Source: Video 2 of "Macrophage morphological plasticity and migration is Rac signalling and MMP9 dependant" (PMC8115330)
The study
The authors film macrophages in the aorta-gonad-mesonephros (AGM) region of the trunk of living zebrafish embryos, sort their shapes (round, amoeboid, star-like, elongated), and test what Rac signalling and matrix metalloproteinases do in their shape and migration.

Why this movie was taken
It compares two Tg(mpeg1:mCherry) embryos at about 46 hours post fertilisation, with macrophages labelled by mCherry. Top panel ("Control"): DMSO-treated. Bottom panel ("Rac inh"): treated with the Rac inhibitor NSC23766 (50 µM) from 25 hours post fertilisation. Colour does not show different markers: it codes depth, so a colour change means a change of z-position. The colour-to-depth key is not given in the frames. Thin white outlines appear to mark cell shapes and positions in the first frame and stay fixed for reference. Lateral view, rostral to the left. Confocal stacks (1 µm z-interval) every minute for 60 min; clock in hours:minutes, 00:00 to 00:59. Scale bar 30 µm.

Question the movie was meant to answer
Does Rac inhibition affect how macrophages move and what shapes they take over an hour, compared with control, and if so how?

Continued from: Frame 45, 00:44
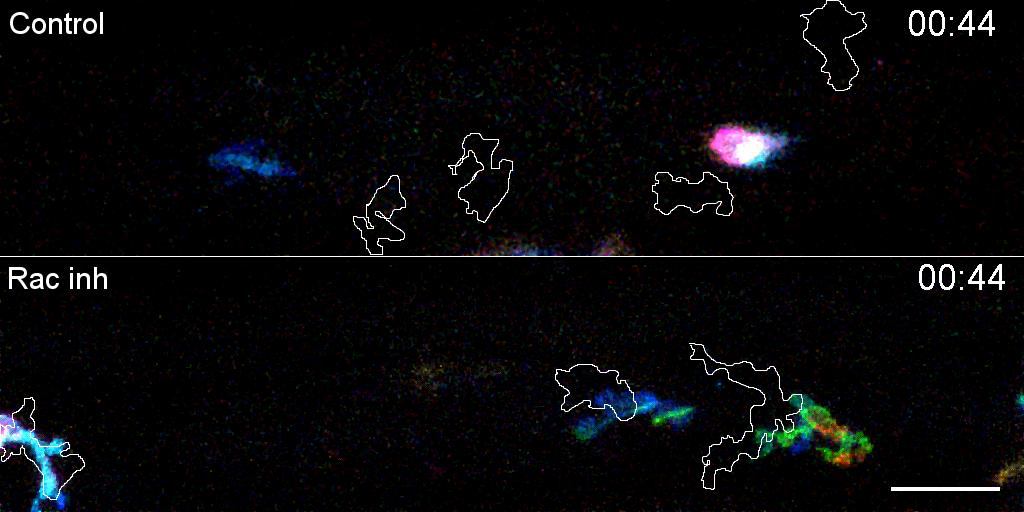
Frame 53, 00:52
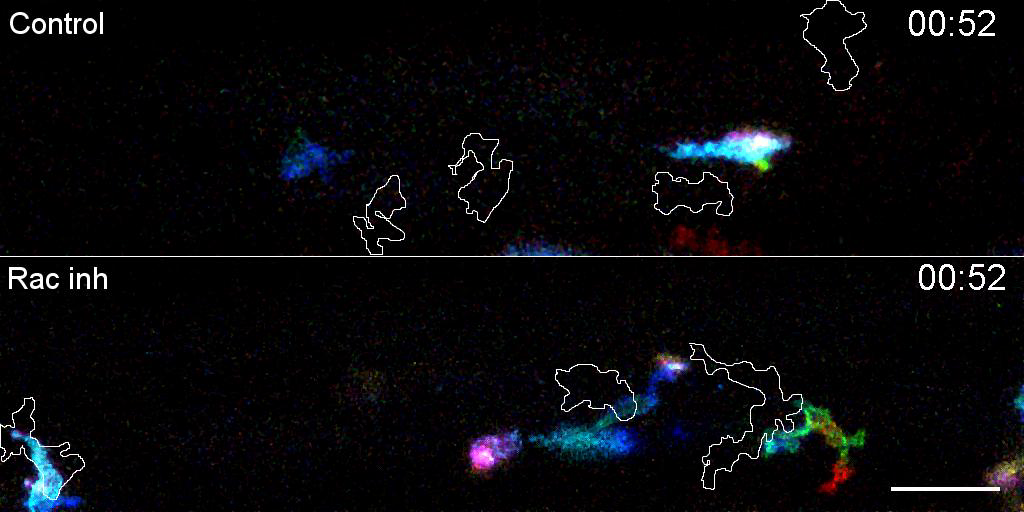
The treated lobed macrophage switches from its caudal run to a new front, but its rear now lags. A dorsal branch appeared at 00:45 and filled as the older caudal branch withdrew by 00:48. Its tip then flattened into another depth along the same straight line on which the caudal-edge cell spread at 00:17, so it is probably also gripping the aorta–vein wall. The rostral end stayed put, stretching the cell to about 35 µm by 00:51. Delayed rear release is plausible, but control cells also show it.

The most rostral cell in each embryo withdrew its rear mainly between 00:49 and 00:51, shifting the control body about 15 µm caudally overall and the treated one ventrally. Rear contraction therefore still works under inhibition. The treated strand instead thinned and extended a ventral process at another depth, with little translocation.

The bright control cell stayed where it had arrived and extended a rostral process by about 12 µm, so it is attached. A rounded treated cell appeared over the strand's caudal tip at 00:50, moved about 20 µm rostrally by 00:51 and over 50 µm in the next minute. It was probably slowed against a vessel wall and then carried by flow; its two-part appearance at 00:52 may reflect movement during the stack.

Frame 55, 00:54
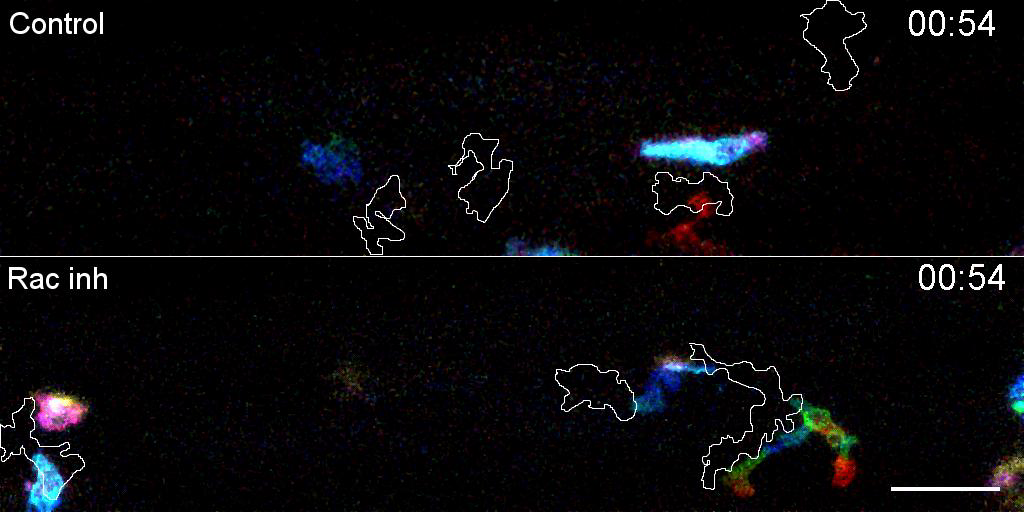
The treated lobed macrophage has now released its lagging rear, so the delay lasted only minutes. By 00:53 its rostral end had pulled in by about 13 µm; a thin caudal process then lengthened from its dorsal tip. A bright control cell used the same order: its rear came in first, by about 5 µm, then its front advanced a similar distance as contents filled the thin rostral process. Rear contraction probably fed the front in both. This control cell appears to be crawling, near 3 µm/min over these two minutes, although its straight path also fits a vessel.

The treated strand instead extended a process about 15 µm ventrally and rostrally while its body stayed put, becoming an arch about 50 µm long. Long protrusion without translocation thus persists here, but a dim control cell, back in view at the former leader's depth, also extended about 10 µm dorsally, into the former leader's starting outline.

The rounded treated cell covered nearly 60 µm rostrally in each minute, far too fast for crawling. Steady rolling or slow transport in a vein, where trunk blood returns rostrally, is likely.

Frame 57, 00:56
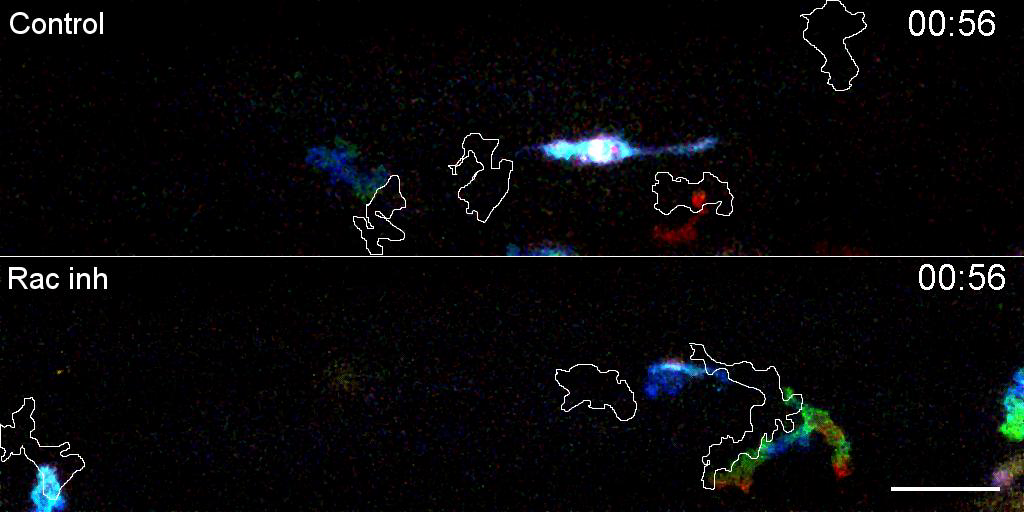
The bright control macrophage makes the fastest attached movement so far: its main body shifts about 30 µm rostrally in two minutes, behind a thin leading process. Its rear lagged and drew into a trailing tail about 25 µm long, so its contents surged forward before the last attachments released. Actomyosin squeezing could drive this, but roughly 15 µm/min is very fast for a tissue macrophage; flow pulling a tethered cell along a vessel would also explain the straight path and tail, though less easily the process ahead.

The most rostral control cell extended about 10 µm caudally and ventrally while its body stayed put. The dim control cell at the former leader's depth kept one end in the former leader's starting outline and drew out ventrally and rostrally. The treated lobed macrophage withdrew its rostral-ventral end by about 5 µm, while the strand's ventral-rostral arm thickened as its caudal bulb shrank, suggesting that contents are entering the recent protrusion. Inhibited cells still redistribute their contents, but one exceptional control run cannot establish a Rac effect. The rounded treated cell was gone within a minute, as expected for transport by flow.

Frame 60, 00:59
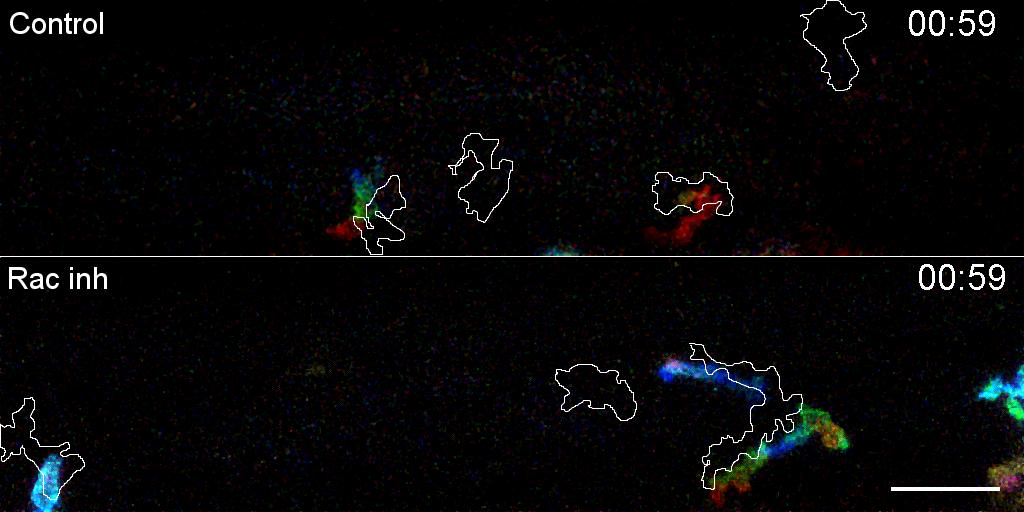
The bright control macrophage releases its tail, moves on behind a process at its front, and is then lost. Its tail shrank from about 25 to 10 µm by 00:57 and was gone by 00:58, while its body moved 10–12 µm rostrally each minute. At 00:58 a thin process reached about 15 µm ahead of the body. A tethered cell dragged by flow should trail its processes, so fast crawling along a vessel wall remains possible up to here. Its disappearance a minute later suggests that flow finally swept it away, though a change of depth is possible. I would therefore leave its run out of the Rac comparison.

The most rostral control cell withdrew its rostral-dorsal arm and filled a ventral process at another depth, returning near its starting outline after a round trip of about 45 µm each way. The dim control cell still lies partly in the former leader's starting outline. The treated lobed cell lost its ventral lobe while its caudal end advanced about 10 µm; it ends roughly 30 µm from its start. The strand withdrew about 8 µm of one arm. Over the hour its centre of mass swung caudally by 20–25 µm and partly back, at about 1 µm/min, as old arms emptied into new ones.

Inhibited macrophages thus still protrude, retract and translocate; the lobed cell matched control speeds of about 2 µm/min, the strand was about half as fast, and more cells are needed.

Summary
These macrophages move by extending several processes, filling one with their contents and withdrawing the others. This probably combines actin-driven protrusion with actomyosin contraction, neither of which is labelled here. Direction depends on which process wins, so the cells often reverse.

In the control, one macrophage advanced about 20 µm rostrally by 00:05, and others followed by 00:20. The most rostral travelled about 45 µm from its start by 00:39 and was nearly back by 00:59. Several control cells faded or left view by 00:44; a dim one, perhaps one of these, re-entered from 00:51.

In the Rac-inhibited embryo, the lobed and strand-like cells kept extending and retracting processes with little net shift for 20 minutes. The lobed cell later moved rostrally (00:20–00:32), reversed (00:38), ran caudally at about 3.5 µm/min (00:39–00:44), and ended roughly 30 µm from its start. The strand swung its mass 20–25 µm caudally by 00:50 at about 1 µm/min, then stretched into an arch of about 50 µm by 00:54. Both embryos also showed briefly visible or fast cells, probably carried by blood flow.

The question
The movie answers this only partly. Rac inhibition at this dose does not stop macrophages protruding, retracting, changing shape or translocating (00:36, 00:39–00:44, 00:59). Elsewhere, fibroblasts without Rac also still spread and form filopodia but migrate more than five times slower (PMC3817791), and zebrafish macrophages lacking Rac2 alone still reach infection sites (PMC10863406).

The clearest difference is length. Measured along their midlines, the two treated cells followed for the whole hour were typically about 40 and 50 µm long, with peaks above 60 µm, against 26–29 µm and peaks near 45 µm for three control cells. Retention is the second: by 00:10 the followed control cells covered at most about a tenth of their starting outlines, the two treated cells more than half. Averaged over five-minute steps, the strand moved at 1.0 µm/min, the controls at 1.6–2.1 µm/min. This fits slower movement with very long extensions.

However, the lobed treated cell averaged 1.8 µm/min, control cells also reversed and formed competing arms, and outlines changed about as much per minute in both embryos. With one embryo per condition, few cells, cells leaving view and incomplete inhibition possible, the difference could be individual variation.

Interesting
First, macrophages may reuse paths and surfaces. By 00:59 the lobed treated cell lay along the strand's original dorsal arm, one control cell was back at its starting outline, and another lay in the former leader's. Two treated cells also flattened along one straight line (00:15–00:20 and 00:49–00:57), probably the aorta–vein wall, where control cells flatten in another movie of this study. Confidence is moderate for the wall and low for path reuse; label endothelium and matrix, and compare repeated paths with chance.

Second, contents often drained through a narrow neck before the rear released (control 00:04–00:07, treated 00:51–00:53). The nucleus may limit passage, and contraction may set the timing. I am confident of the sequence, not the cause. Nuclear and myosin reporters, with myosin inhibition, would test it.

Third, some labelled cells may settle on vessel walls and then be lost to flow. The bright control cell appeared within a minute (00:44), stayed about ten minutes, ran straight at 10–17 µm/min with a process ahead as well as a tail (00:54–00:58), then vanished. Crawling on the wall and pulling by flow both remain possible. Image with a vessel reporter at higher speed, and briefly stop the heart.

